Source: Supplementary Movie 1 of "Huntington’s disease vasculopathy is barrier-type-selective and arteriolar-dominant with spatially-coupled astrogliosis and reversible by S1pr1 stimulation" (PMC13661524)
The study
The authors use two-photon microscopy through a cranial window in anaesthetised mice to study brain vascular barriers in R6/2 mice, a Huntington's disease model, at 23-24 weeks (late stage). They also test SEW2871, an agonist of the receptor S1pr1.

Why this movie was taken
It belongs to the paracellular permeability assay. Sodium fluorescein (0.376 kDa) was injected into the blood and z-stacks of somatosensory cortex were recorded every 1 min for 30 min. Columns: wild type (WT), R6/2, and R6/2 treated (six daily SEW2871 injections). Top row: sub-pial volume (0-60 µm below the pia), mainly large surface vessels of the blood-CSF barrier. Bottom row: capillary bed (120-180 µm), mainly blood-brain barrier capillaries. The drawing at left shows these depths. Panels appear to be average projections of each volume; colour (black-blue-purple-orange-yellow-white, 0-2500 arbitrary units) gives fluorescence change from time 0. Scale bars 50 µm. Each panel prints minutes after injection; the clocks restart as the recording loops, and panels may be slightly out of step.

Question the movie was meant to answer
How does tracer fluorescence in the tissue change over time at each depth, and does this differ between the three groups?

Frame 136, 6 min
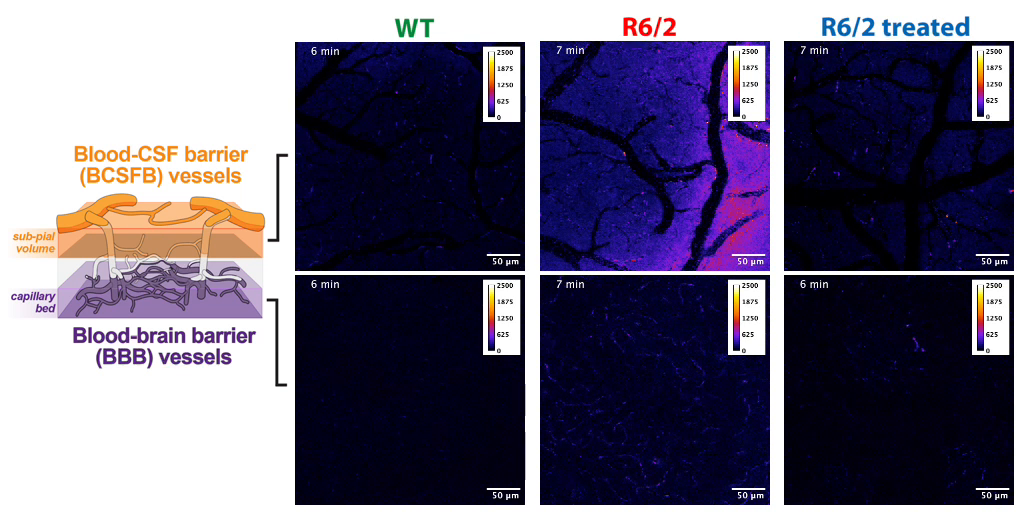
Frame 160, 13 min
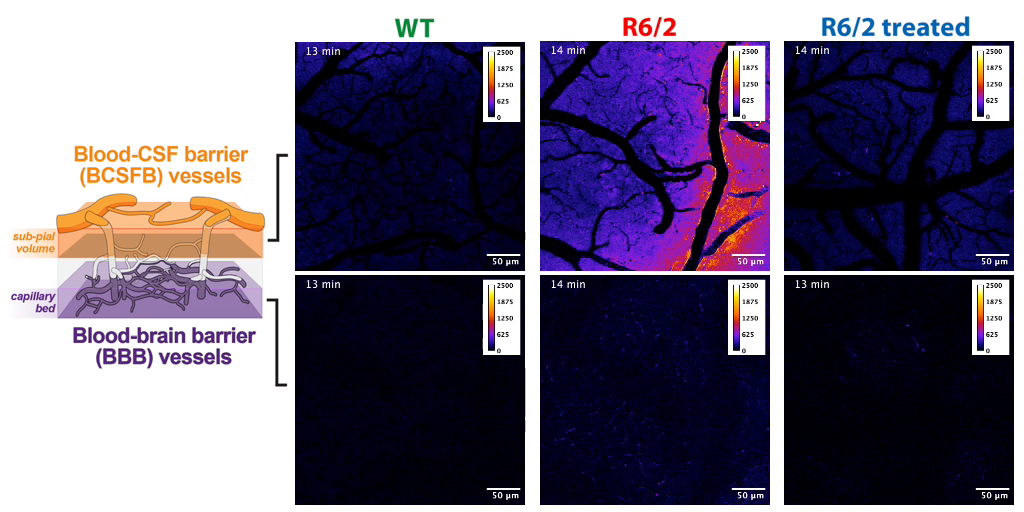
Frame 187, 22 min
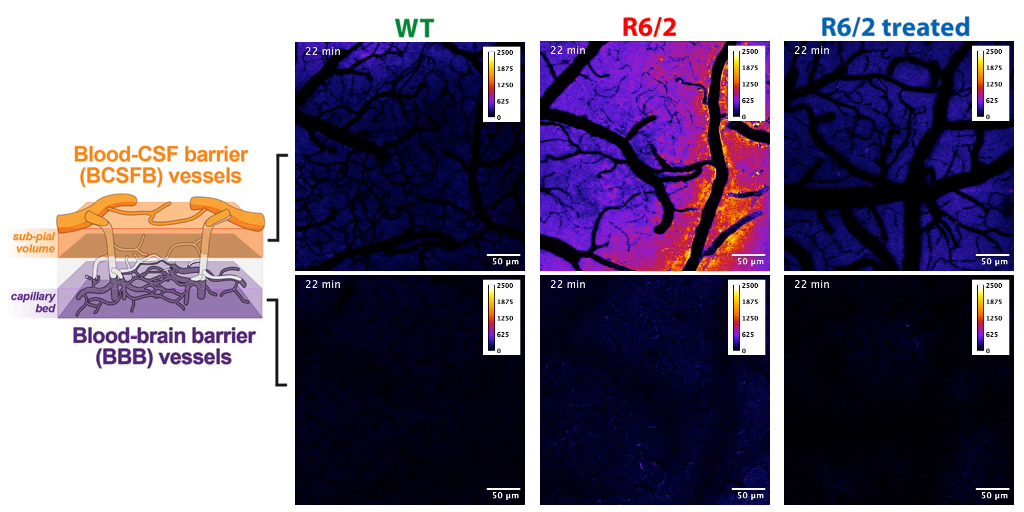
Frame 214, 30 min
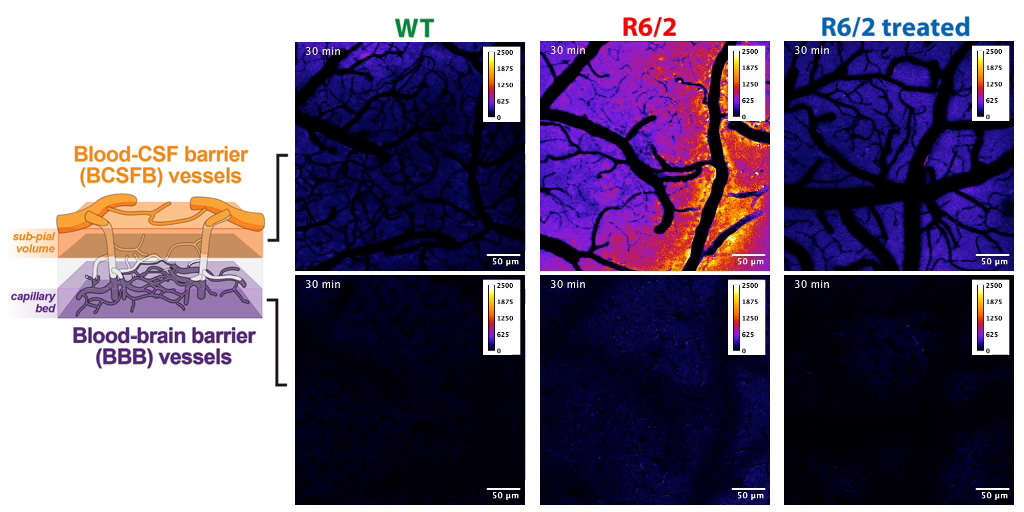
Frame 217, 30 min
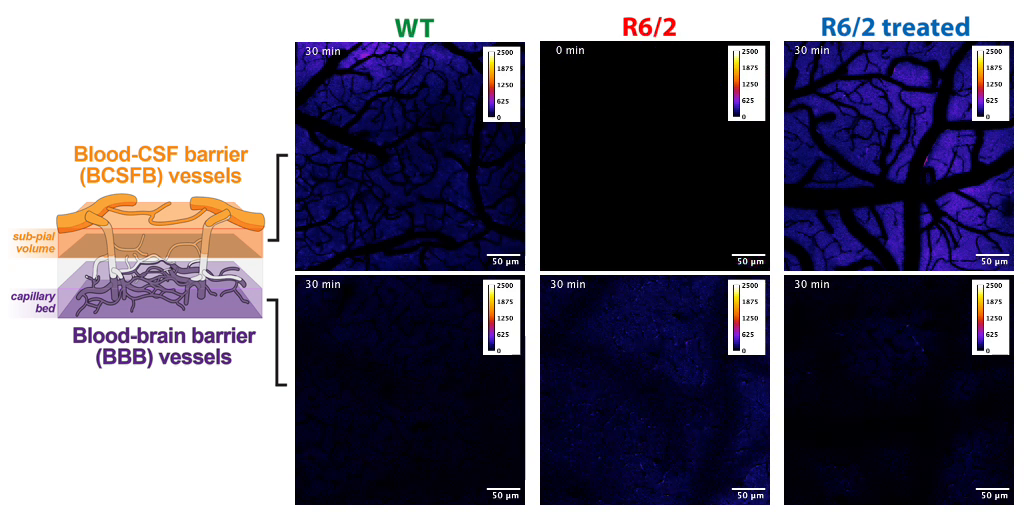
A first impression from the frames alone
A similarly large branching vessel tree in the same field shows no leak halo. Frames: tissue beside the trunk loads strongly, but tissue around the other large tree and its hooked end stays among the least loaded in the field, with no gradient centred on its walls. Inference: two large surface vessels in one mouse, sharing the same blood tracer, may differ greatly in permeability. Artery-versus-vein identity is an obvious candidate, since endothelial junctions and transport are known to vary along the arteriovenous axis. If so, R6/2 barrier loss would be selective for vessel class rather than general.

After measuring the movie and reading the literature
Neighbouring surface vessel shows no clear leak halo
In one Huntington's-model mouse, leaked dye formed a late rim along one brain-surface vessel but no comparable rim along an equally wide vessel beside it; much of that contrast follows a field-wide gradient, and whether artery versus vein matters was not testable.

The claim rests on one untreated R6/2 field, so two tests it needs are missing: vessel class cannot be assigned, and no second R6/2 field exists. A per-side test also came out partly against it.

What is seen. Sodium fluorescein loads the superficial cortex unevenly. At 30 min tissue beside the tree's wall is no brighter than further out (550, 560, 630), whereas beside the equally wide trunk it is (1300, 1150, 880). A bright wall appears in 12 of 12 trunk segments, 2 of 17 tree segments, 9 of 34 WT and 6 of 41 treated segments. A synthetic halo half the trunk's size would have been found; a quarter-size one might not.

What went against it. With each side taken separately, the wall/outer ratio is 1.14 and 1.07 for the trunk and 1.00 and 1.08 for the tree; the tree's far side has a mild rim in 9 of 12 segments. Each vessel therefore partly reports the slope of the field. At 4 min the trunk has no rim, and brightness keeps rising to its right. The hooked end is not poorly loaded: its surroundings sit at the 57th-68th percentile.

The best reading is a regional gradient set early (2-min map correlates 0.90 with 30 min), with a modest late rim on right-hand vessels. WT has a similarly uneven relative map. The gradient is not just fixed optics: the left gains 2.4-fold from 9 to 30 min, the right 1.5-fold. Its cause is untested. A true permeability difference between the two vessels remains possible, about 35%; the trunk's wall gains more than its surroundings (2.05 vs 1.72), the tree's hardly (2.43 vs 2.38). Artery-versus-vein selectivity is untested; lumen clearance is alike.

The paper attributes leak to large sub-pial arterioles and venules and in review suggests that its reversal may be arteriole-driven, from claudin-5 staining. Its NaFluo index averages 100 uniformly placed regions per mouse, and Supplementary Fig. 3 uses a per-animal index. Fig. 1d could not be seen. The nearest other papers opened, on Apom-/- mice and on albumin leak in R6/2, give no per-vessel small-tracer leak in the passages read. What is left as new is a two-vessel comparison in one field. The authors' stacks of seven R6/2 mice, with vessel maps, could settle it.

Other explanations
1. Real difference in wall permeability between the two vessels, about 35%. For: same blood, same calibre, both shadow the deep panel, trunk-size halo on tree excluded, segments 12/12 vs 2/17 and growing trunk rim. Against: side-balanced contrast only about 1.10 vs 1.04, tree's far side has a rim in 9/12 segments, no trunk rim at 4 min, early maximum right of the trunk.
2. Artery-versus-vein selectivity, about 12% (inside rival 1). No test available. A lumen-clearance proxy does not separate the vessels (positive fraction at 2, 3, 4 min 0.67, 0.44, 0.30 vs 0.63, 0.39, 0.28). Branching shape is only suggestive.
3. Subtraction or shadow beside vessels hiding a halo: wall dips occur in controls, but equal calibre and deep shadows of both vessels argue it should act on both. Under 10% as sole cause.
4. Tracer collecting in a perivascular/CSF space along the trunk instead of local wall leak: possible for the late rim, untested.
5. Surgical or light damage on the right: not excluded for this field. The authors used TRITC-dextran as a control but concede that craniotomy effects cannot be completely excluded.

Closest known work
Nearest opened: PMC13661524 (source): same movie, pial leak, arteriolar emphasis; left over is only the within-field comparison of NaFluo at two pial vessels.
PMC6877292 (opened, passages): same group, Apom-/- mice, same NaFluo assay with parenchymal averages, SEW2871 reversal; vessel classes resolved for transcytosis only in the passages read.
PMC5259798 (opened, passages): R6/2, FITC-albumin in sections; diffuse fluorescence along perivascular spaces and parenchyma; no artery/vein comparison in the passages read.
Search openings only: PMC11291892, larger periarterial than perivenous spaces, relevant to rival 4; PMC8257611, vessel zonation of a different transport route.

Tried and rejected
Artery/vein by lumen clearance: no separation. Hook among least loaded: rejected. Trunk as early centre: rejected. Fixed optical tilt as sole cause: rejected, gain is not uniform. Tree deeper than trunk: not supported. Trunk-size halo being undetectable: rejected. Loops as replicates: rejected, replays. Clean all-or-none contrast: weakened by the side-split test. Searches for class-resolved pial NaFluo leak gave no direct match.

